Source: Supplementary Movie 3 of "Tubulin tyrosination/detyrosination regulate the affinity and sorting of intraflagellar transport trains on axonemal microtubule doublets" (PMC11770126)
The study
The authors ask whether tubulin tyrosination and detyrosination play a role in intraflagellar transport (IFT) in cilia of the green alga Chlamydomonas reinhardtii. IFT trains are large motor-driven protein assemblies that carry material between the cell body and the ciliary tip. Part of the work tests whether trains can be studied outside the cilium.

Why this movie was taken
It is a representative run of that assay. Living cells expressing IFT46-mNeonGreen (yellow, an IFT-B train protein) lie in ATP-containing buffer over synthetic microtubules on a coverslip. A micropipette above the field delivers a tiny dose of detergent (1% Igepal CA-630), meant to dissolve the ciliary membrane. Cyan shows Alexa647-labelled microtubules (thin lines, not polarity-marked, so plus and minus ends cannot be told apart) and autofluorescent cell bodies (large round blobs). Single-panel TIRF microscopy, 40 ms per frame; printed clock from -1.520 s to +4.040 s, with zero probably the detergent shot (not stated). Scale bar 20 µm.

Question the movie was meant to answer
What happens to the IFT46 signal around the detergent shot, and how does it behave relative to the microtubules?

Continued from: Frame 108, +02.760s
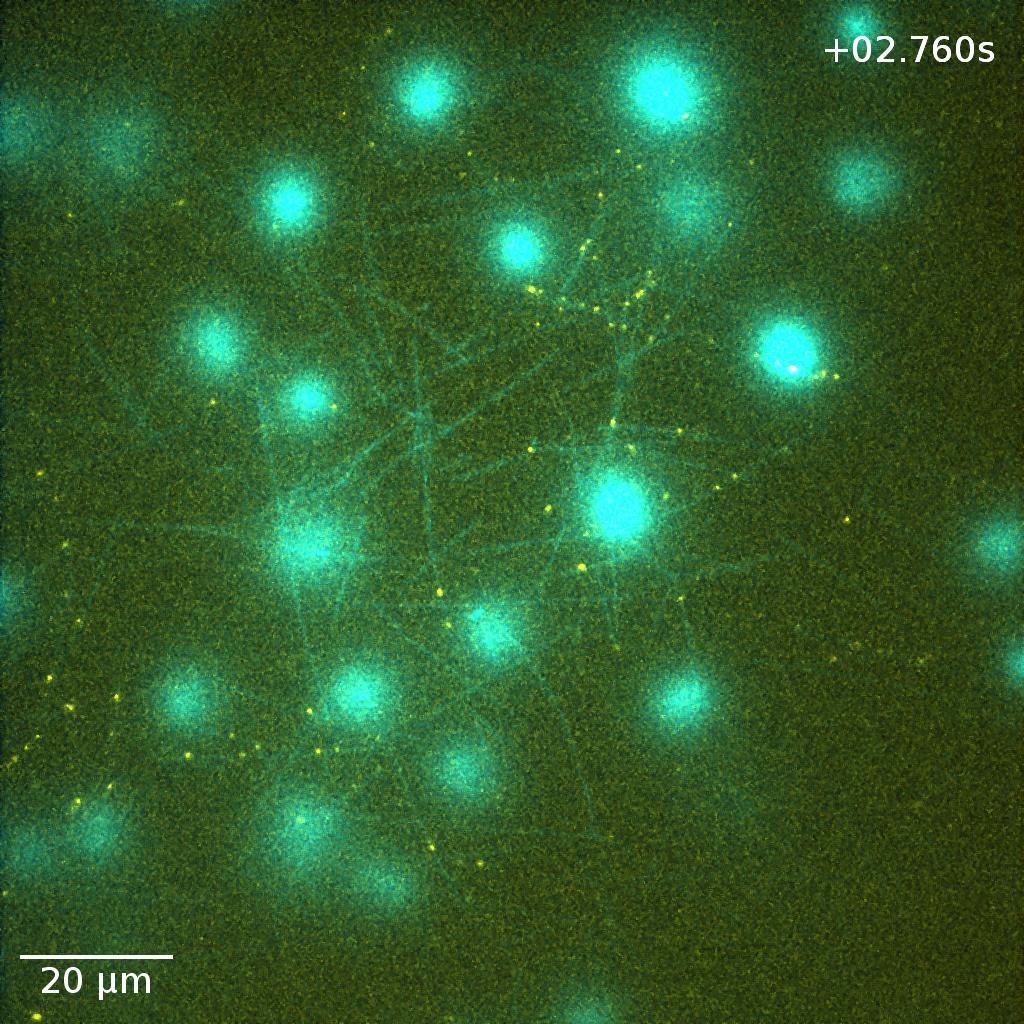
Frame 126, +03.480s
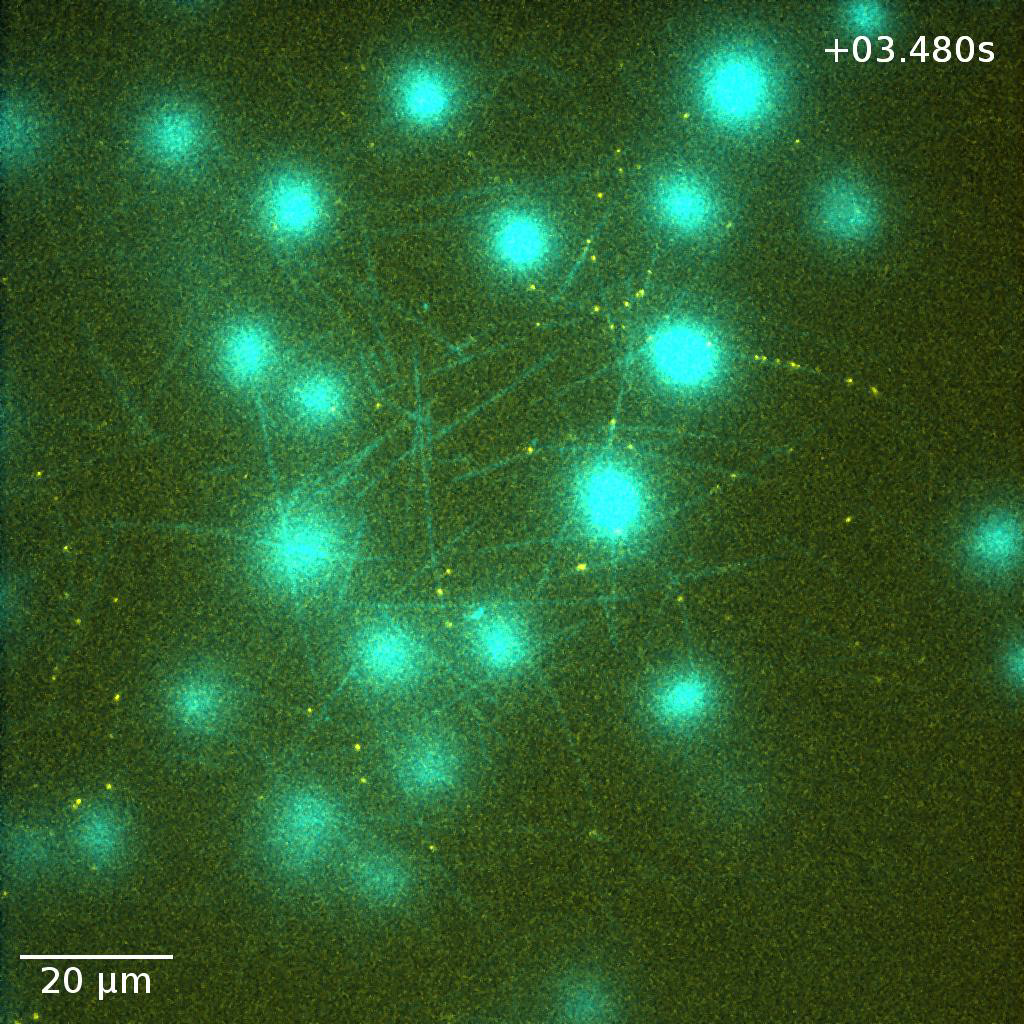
Fewer trains are now moving, but those that do still follow microtubules. The cell to the right of the mesh moves about 15 µm toward it by +3.360 s, in jerks, and leaves behind a row of IFT46 puncta spanning about 16 µm. That is longer than a Chlamydomonas cilium, and the row lies along a synthetic microtubule that continues toward the edge of the field, so these trains have probably landed on that track rather than remaining on one axoneme.

They behave accordingly. Two puncta run outward along this microtubule at about 13 µm/s by the printed clock and pause. After +3.160 s one outer punctum leaves its stationary neighbour and moves on outward, about 3 µm by +3.480 s, at roughly 11 µm/s. This matches the apparent speed of trains in the intact cilia at the start, so axonemal sliding is not needed to explain it. Another train crosses about 13 µm of a filament among the lower-left cells.

Elsewhere retention dominates: the train at the diagonal filament's crossing has held for about 2.8 s. One punctum on a near-horizontal filament disappears, and the clump above the mesh thins, by detachment or bleaching.

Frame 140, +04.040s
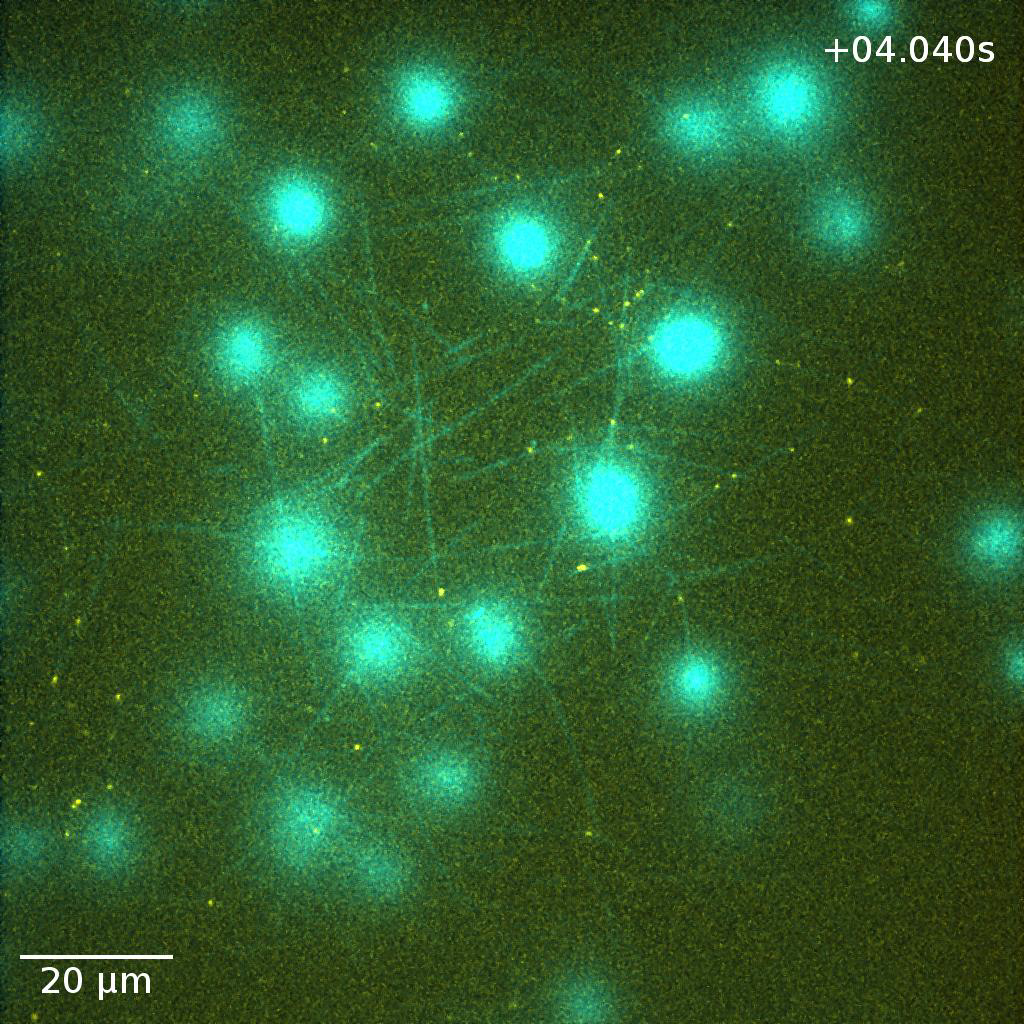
The last clear runs are under way while most trains on the synthetic microtubules stay parked. The outermost punctum beyond the cell to the right of the mesh continues along its microtubule away from that cell, about 6 µm in 0.56 s, while its neighbour on the same track stays fixed. Its steady 11 µm/s by the printed clock equals the apparent speed of trains inside the intact cilia before the shot, so it is most simply a train still being walked by its motors. At the upper right another train follows a faint filament at about 13 µm/s until +3.800 s. The inner puncta of the row dim and mostly vanish, by detachment or bleaching.

The trains at the crossings above and beside the central bright cell have not moved. Above them, an upper cell withdraws about 10 µm and fades, probably lifting off.

The movie therefore supports membrane opening, release of trains, and both landing and processive travel on bare microtubules. It does not show which motor drives each run, because the ends of the filaments cannot be told apart.

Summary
IFT trains, marked here by the IFT-B subunit IFT46, normally shuttle along the axonemal doublets inside the ciliary membrane. From -1.520 to +0.120 s, IFT46 stayed in cilium-shaped rods about 10 µm long, and in still cilia trains could be followed running toward the tip while living cells held on, rocked or swam. From about +0.16 s, IFT46 near the mesh became diffuse and grainy as detergent probably opened the membranes. Disruption spread outward, and the last lower-left rods broke up by +0.720 s. Single cilia went from rod to puncta in about 0.1–0.2 s. From about +0.24 s the released puncta landed on synthetic microtubules, and dozens then ran along them in straight, steady runs of up to about 20 µm, mostly near 12 µm/s by the printed clock. Many runs ended at filament ends or crossings, where some trains stayed to +4.040 s; fewer were moving in the last second. Other particles drifted away or dimmed. Cell bodies remained whole but kept shifting, as their ciliary anchorage presumably failed.

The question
Largely answered. IFT46 is in rods at -1.520 and -0.080 s, breaks up from about +0.16 s, and is almost entirely puncta by +1.320 s. Membrane opening is inferred, since no membrane marker is shown. The puncta then land on, travel along and often stop on the microtubules: the positions of moving puncta fall on filaments more than twice as often as chance predicts (about 72% against 29%). Many directions at once, steady speed, and runs long after the shot argue for motors rather than flow. In a companion movie with the ciliary membrane protein FMG1b labelled, no comparable runs appear. Unmarked polarity leaves the motor for each run unknown.

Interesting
First, trains on bare microtubules moved at about the same apparent speed as tipward trains inside intact cilia of the same movie (about 12 against 10–12 µm/s). Both are about five times the 2.1 µm/s known for anterograde trains (PMC5662288), and runs in a companion polarity-marked movie are near 2.3 µm/s, so the printed clock is probably compressed. The membrane and doublet lattice may therefore not be needed for normal speed. Moderate confidence. Test with the original acquisition times and polarity-marked tracks.

Second, many trains stopped abruptly at filament ends or crossings and stayed, one from about +0.720 to +4.040 s. Motors may stay bound when the track ends or is blocked. Moderate confidence in the pattern, low in the cause. Test by co-labelling kinesin-2 and dynein-2 and by varying microtubule density.

Third, a jerking cell right of the mesh left a 16 µm row of puncta on a synthetic microtubule, and trains later moved off along it, suggesting direct hand-over from an exposed axoneme. Low to moderate confidence. Test by labelling axonemal tubulin separately.

